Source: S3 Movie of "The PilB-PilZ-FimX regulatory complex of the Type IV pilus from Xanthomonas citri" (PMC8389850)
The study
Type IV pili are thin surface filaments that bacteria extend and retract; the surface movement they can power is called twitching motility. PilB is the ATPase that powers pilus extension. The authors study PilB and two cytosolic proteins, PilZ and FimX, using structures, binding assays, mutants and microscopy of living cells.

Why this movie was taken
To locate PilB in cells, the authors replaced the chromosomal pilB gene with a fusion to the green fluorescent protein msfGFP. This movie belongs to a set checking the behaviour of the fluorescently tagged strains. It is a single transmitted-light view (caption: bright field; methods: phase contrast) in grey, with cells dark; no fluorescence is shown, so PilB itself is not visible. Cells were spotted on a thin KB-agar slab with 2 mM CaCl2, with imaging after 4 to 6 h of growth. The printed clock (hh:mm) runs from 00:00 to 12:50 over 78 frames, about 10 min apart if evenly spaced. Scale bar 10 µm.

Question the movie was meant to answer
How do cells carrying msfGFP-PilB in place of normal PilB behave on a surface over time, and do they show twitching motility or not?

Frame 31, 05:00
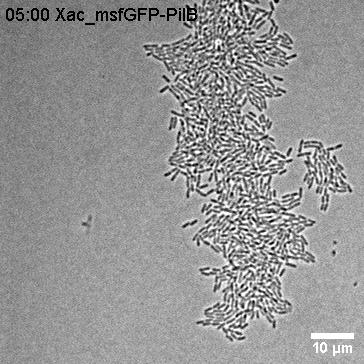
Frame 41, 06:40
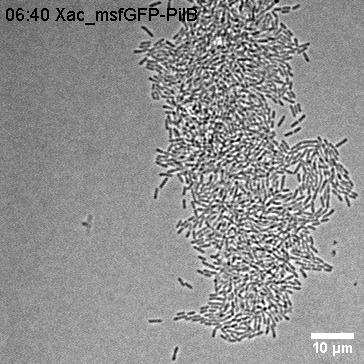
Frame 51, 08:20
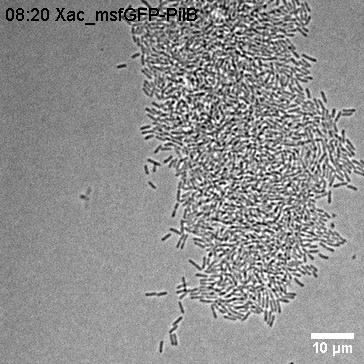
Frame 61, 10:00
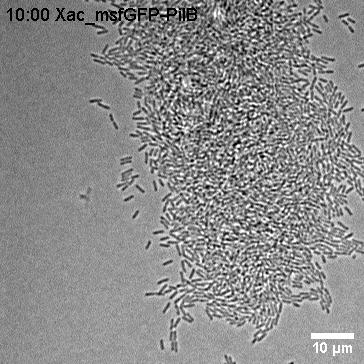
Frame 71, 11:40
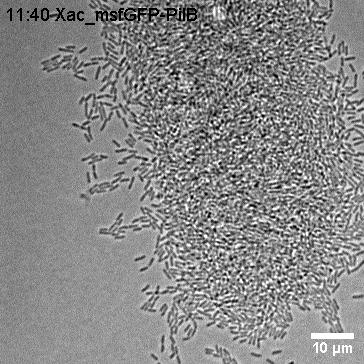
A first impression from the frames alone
Two interior bright sites stay fixed relative to each other for about six hours while the colony keeps growing. Seen: the first spot holds its place, apart from the field jump after 08:00 that moves everything together. The second appears around 06:10 and behaves the same way. By eye on the contact sheets, their separation (roughly 17 µm) hardly changes between 06:10 and 12:20, while the colony widens and its interior becomes mottled. Established: a growing single-layered sheet should carry interior landmarks apart as cells elongate; in other species, crowded rods can verticalise and start second layers. Inference: the interior may be jammed or anchored to the agar, with its growth going upward, and these spots may be the sites where cells first left the plane. If so, later outward spread comes from a mobile rim and not from bulk expansion, which sharpens the case for active movement at the edge.

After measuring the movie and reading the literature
Colony flows past two fixed bright spots
Two bright spots inside one growing bacterial colony do stay put for hours, but one lies where the sheet of cells barely moves and the other stays while visible cells move past it, so they do not show that the colony's middle is stuck.

Three limits come first. There is no z-stack, so what the spots are is untested. Flow is read from a projected image. And a blind test of all bright peaks gave no general pinning: of 27 peaks in clear flow, 2 stayed above z 3 in place and 1 at its carried place, with chance about 0.8.

The first reader saw two bright spots inside an expanding Xanthomonas citri colony that kept their spacing for six hours, and suggested a jammed or anchored interior that grows upward, so that spread must come from a mobile rim.

Both spots are real (2 of 2). Registered to a debris speck, the upper moves 3 px from frame 30 to 78 and the lower 3.6 px from frame 35. Both shift with the field at frame 50, so neither is camera dust. Spacing rises from 73 to 79 px. Bright gaps between cells were already near both places early on.

The jamming inference fails for the visible layer of this colony. Subpixel correlation, checked with imposed shifts, shows texture left of the midline moving left and right of it moving right, with stretch across the strip rising from 0.0044 to 0.0115 per 10 min; kymographs fan apart. Round the upper spot net flow is nearly zero, so it should stay. Round the lower one, texture moves about 18 px while the patch moves 2 px in that direction. That meets one of the reader's own refutation criteria. Spacing could not show this, since carriage by the flow predicts about 80 px as well.

Part of the idea survives. Interior stretch is only 15-40% of the area growth of a nearby isolated microcolony, and the interior darkens. Piling up is likely, though slower growth or gap filling would also fit. The upper spot passes through a streak, a ring with a dark dot and a widening patch: perhaps a cell tipping upright, perhaps a void. I put piling-up at about 50% and a fixed void or agar feature at 40%. Rim against bulk is not either-or: side flow reaches 0.5-0.75 px per frame, against a mean edge advance of about 1.4. Fig 4B shows smooth edges without working pili, but no such control exists for this movie.

S11 Fig shows the field and the upper spot without comment. The nearest known result is interior second-layer onset in E. coli. None of four other movies opened has an equal fixed pair, though three were measured and most of their peaks lay in too little flow to test. What remains is one site in one movie, of modest interest.

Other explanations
1. A void, liquid pocket or agar pit/bump fixed to the pad (about 40%, likelier for S2). For: S2 stays while texture moves about 18 px; gaps at both places early; PilZ-movie debris stays visible in place once covered. Against: no particle or bubble is seen at S2 while it is at the colony edge; the spots grow and change texture, unlike the sharp PilZ-movie bubble. Upward piling at a fixed void would combine both.
2. Whole visible interior jammed or anchored (about 5%). For: a very slow centre and stretch below microcolony growth. Against: flow profile and kymographs. A hidden stuck layer remains possible.
3. Dead or lysed cells or debris (about 4%). Untested; for S2, debris carried in the visible moving layer does not fit.
4. Camera dust or registration error (about 1%). Against: both spots move with the sample at frame 50.
5. A general fixed brightness pattern, including shading: fixed-place correlation 0.20 against 0.03 when carried, 0.14 against 0.04 without S2; the blind peak test gives no clear excess.

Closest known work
Nearest: PMC4208374 (opened). E. coli under agarose: the second layer starts near the colony centre for mechanical reasons and area growth then slows, shown by confocal. Same: interior of a growing sheet on a pad. Differs: no optical proof here; twitching strain; sites followed for hours. What is left as new: one off-axis site (1 of 2 spots, 1 movie) that keeps its place while visible texture moves past.
PMC11754464 (opened): Myxococcus xanthus layers form at +1/2 orientation defects, holes at -1/2. Differs: no growth in that assay; defects not mapped here.
PMC11868832 (opened): Pseudomonas aeruginosa; pilU mutants stand upright with a multilayered edge, wild type has a single-layer front with growth-driven expansion behind. Differs: edge focus.
Abstract only: PMC6180060, E. coli sheet as active nematic; PMC8599862, Vibrio cholerae reorientation cascade.

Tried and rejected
Measurements against my reading or inconclusive: blind peak test, 2 of 27 fixed and 1 of 27 carried above z 3, no significant excess; three weaker hand-picked patches outlast their carried places but fall to z 1-2, and were picked for persistence; stretch far below microcolony growth partly favours the reader's 'upward growth'; an earlier robust fit gave lower stretch (0.0018 to 0.0094) than the final central fit (0.0044 to 0.0115). A small window centred on S2 also reads -18.8 px of texture motion, so the patch is an envelope and not a rigid object.
Dropped: S2 track at the wrong row; integer-pixel flow with a false zero median; long-lag patch correlation, since interior patches at 4 h match the chance level 0.27 (S1 0.45). PMC11755464 was opened by a mistyped id and is unrelated. Ten searches or fewer did not find a fixed-site report; that is a limited search.

